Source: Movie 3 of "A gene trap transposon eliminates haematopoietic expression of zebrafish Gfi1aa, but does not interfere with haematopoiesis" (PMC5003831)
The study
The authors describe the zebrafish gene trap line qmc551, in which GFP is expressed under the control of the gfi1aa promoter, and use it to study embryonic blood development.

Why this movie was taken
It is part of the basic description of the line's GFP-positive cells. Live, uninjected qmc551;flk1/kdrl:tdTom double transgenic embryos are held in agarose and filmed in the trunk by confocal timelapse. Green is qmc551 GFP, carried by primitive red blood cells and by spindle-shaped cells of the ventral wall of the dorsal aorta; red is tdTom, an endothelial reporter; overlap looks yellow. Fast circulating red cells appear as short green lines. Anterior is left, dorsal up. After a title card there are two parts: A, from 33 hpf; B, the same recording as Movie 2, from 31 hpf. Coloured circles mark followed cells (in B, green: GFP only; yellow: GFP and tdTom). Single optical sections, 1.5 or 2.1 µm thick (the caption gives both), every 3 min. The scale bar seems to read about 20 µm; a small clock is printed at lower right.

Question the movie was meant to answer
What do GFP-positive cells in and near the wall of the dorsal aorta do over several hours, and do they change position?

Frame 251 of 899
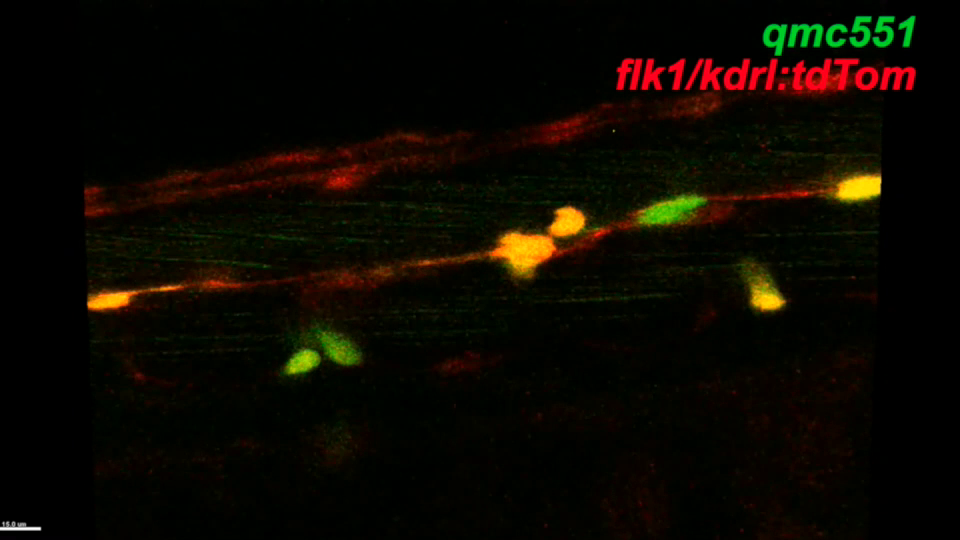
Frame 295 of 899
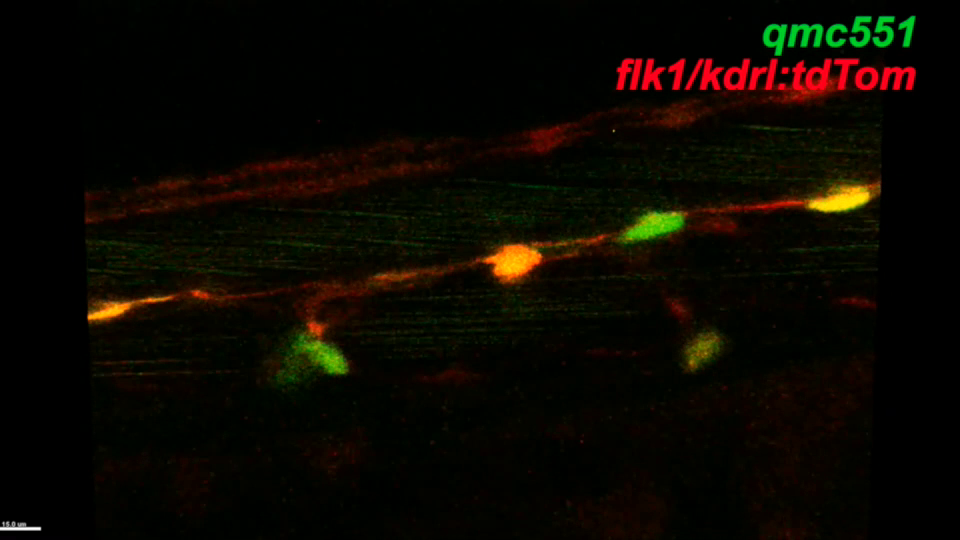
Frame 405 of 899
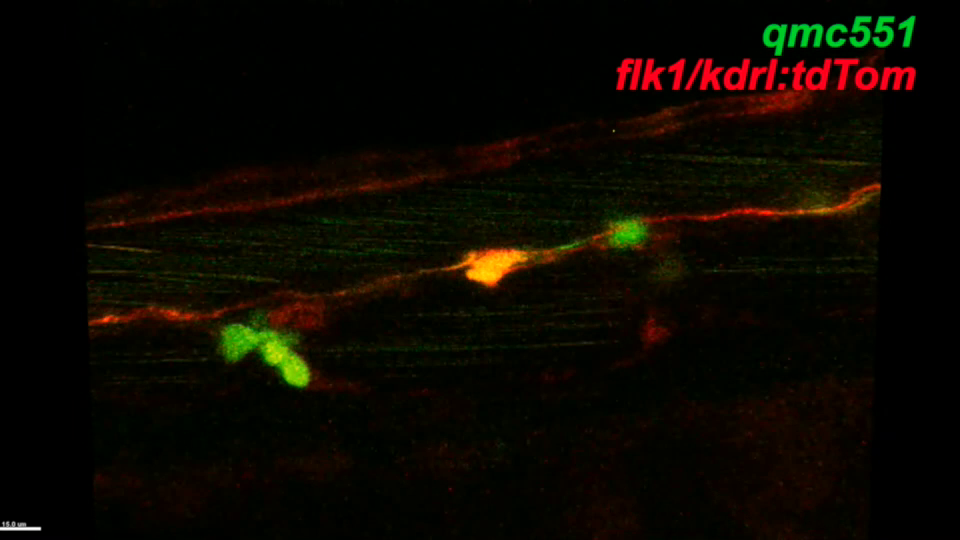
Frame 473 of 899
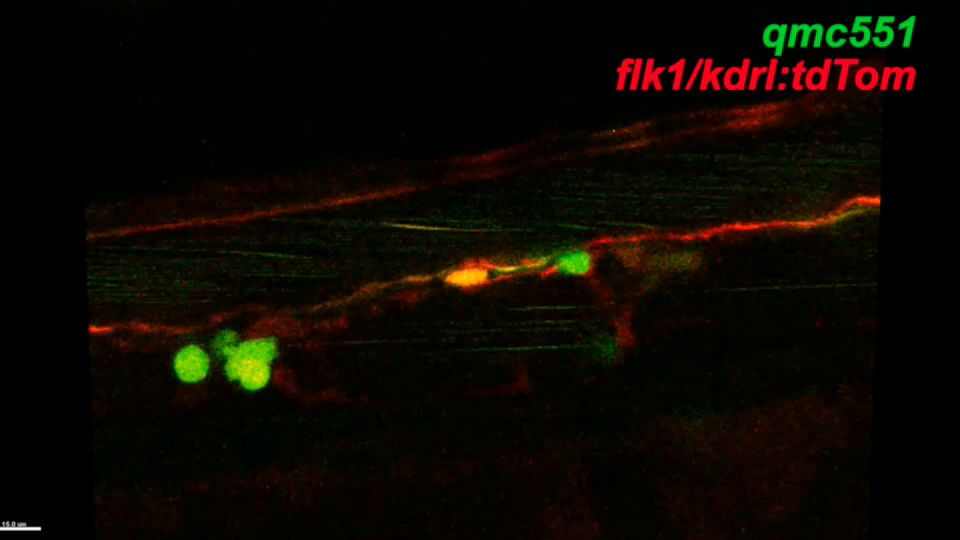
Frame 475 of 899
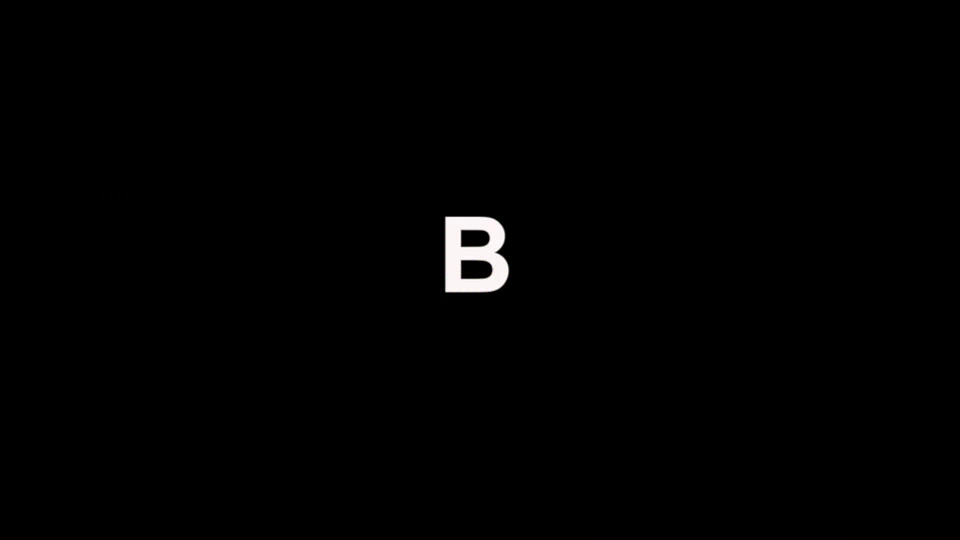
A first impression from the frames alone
Transient tdTomato strands and pillars cross a space that carries blood flow. tdTomato strands grow down from the floor (295-336), one becomes a plump loop, and a pillar spans the gap by 461. Streaks of moving red cells run in this same depth range, starting just below the floor, so part of the space is probably perfused vein rather than tissue gap. Pillars across a lumen would suggest vein splitting, late separation of artery and vein, or scaffolds that slow blood cells. The notes call them remodelling endothelium without considering that they may cross the lumen. A strand running beside the lumen and grazing the section is also possible.

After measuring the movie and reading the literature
Short-lived vein-wall strands beneath the zebrafish aorta
In one living zebrafish embryo, strands of vessel-lining tissue appear and vanish within about half an hour to an hour across the blood-filled space under the aorta, and almost no blood-cell tracks were found crossing them, but one thin image slice cannot show whether they are pillars, folds or pocket walls.

The test that would settle this, a depth series with a dye in the vessel, is not available: the movie is one thin section of one embryo. What follows is therefore limited.

Strands of endothelial tissue do appear across the space below the aortic floor at about 36 to 40 hours. A tailward one spans it in frames 305-349 and then breaks; a later pillar spans it in 441-469 and is broken by 473. They are mostly 2-4 µm wide and well above background. That they grow downward from the floor is not established, since the tailward one is first seen in mid-gap.

The first reader was right that the space carries blood. Streaks fill it, and the authors' legend says such lines in the vein are circulating red cells. Detected tracks did not cross the tailward strand: 0 of 50, against 16 of 73 at an imaginary line in the same images and 10 of 99 after it broke. I did not test whether the strand's own signal splits faint tracks, and by eye one faint track in frame 325 may pass it. For the pillar, 0 of 16 against 17 of 100 earlier is not significant, and crossings there were already few at the start of the movie (14 of 195).

Behind the tailward strand, a stretch of about 23 µm lacked tracks (0.00-0.08) while the aorta above did not change. A slim post in midstream would not do this, so a fold or wall fits better than a free pillar. But the stretch had lost most of its tracks before the strand existed, and lost many again after it broke. The strand is therefore not shown to cause the interruption.

Slow drift of the section across an uneven vein wall is a serious rival. The aortic roof pattern stayed stable while the tailward strand formed, but the floor and gap patterns changed as it broke, and all around the pillar the roof was less stable. Vein profiles in Movie 5 shrink as if grazed. In part B, 3 of 45 tracks cross a similar column, so it does not confirm interruption.

The authors describe venous pockets trapping blood cells in Movie 4, in another line at 48 hours. Brief pillars and folds that break within an hour or two are known in the tail vein plexus at this age. What remains new is the place, the trunk vein, in one embryo. Vein splitting, artery-vein separation and slowing of blood cells are not shown.

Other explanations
1. Section effect: slow drift in depth or rotation over an uneven vein side wall, about 32%. For: 1.5 µm single sections; the tissue slides about 80 px headward; Movie 5 profiles shrink as if grazed; flow loss and return are not locked to the strand; pattern correlation drops as the strand breaks (frames from 349: floor 0.75, gap 0.52) and around the pillar (roof 0.72-0.75, floor 0.71-0.73). Against: roof correlation stays 0.84-0.95 from 283 to 349, so no sudden focus jump as the strand forms; aortic width stays 96-111 px.
2. Free-standing transluminal pillar or early vein splitting, about 13%. For: 2-4 µm width, transience and age match tail-plexus pillars. Against: no tracks on one face at 277-363; no third dimension. The crossing test cannot separate pillar from wall.
3. Aorta-vein separation or connection, about 2%: not measured; no evidence for it.
4. Scaffold slowing blood cells, about 1%: speed was not measured.
5. Noise, compression or repeated frames: excluded by contrast and persistence over many distinct images.

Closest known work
Nearest: PMC10706262 (opened at passages). Transluminal pillars in the zebrafish caudal vein plexus, 1.7 ± 0.7 µm wide, from sprouting, lumen expansion and folds; one-third disappeared between 28 and 48 hpf; fragile connections broke within an hour or two. Same: age, venous bed, brief bridges, similar size. Differs: tail plexus, 3D reconstruction. Left as new: only the place, the trunk vein under the blood-forming aortic floor, and the timed loss of tracks in one embryo.
PMC6026200 (opened at passages): pillars in the same plexus from 30 hpf, fusing to split dorsal from ventral vein by 36-40 hpf. Same age and splitting idea; tail plexus, with 3D and electron microscopy.
PMC5003831 (source, opened): venous pocket in Movie 4. Same trunk vein; other line, 48 hpf, no flow interruption described.
PMC6033906 (title and opening only): Yap/Taz in posterior cardinal vein development; not followed.

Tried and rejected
Mean red over space and time mixed strands with yellow cells, so lifetimes come from the images. Automatic strand position wandered after the tailward strand broke, so the post-break crossing count is approximate. The pillar crossing test is not significant and is not used as evidence. The part B count (3 of 45) has no control. A first stability script returned nothing and was rerun. Not run, for lack of calls: adding artificial tracks across a strand to test the detector, and several virtual lines instead of one. Searches for sprouting artery-vein segregation and for niche remodelling by arriving stem cells did not return the papers sought; checks gave no trunk-vein report. Movies 1 and 6 were not opened.

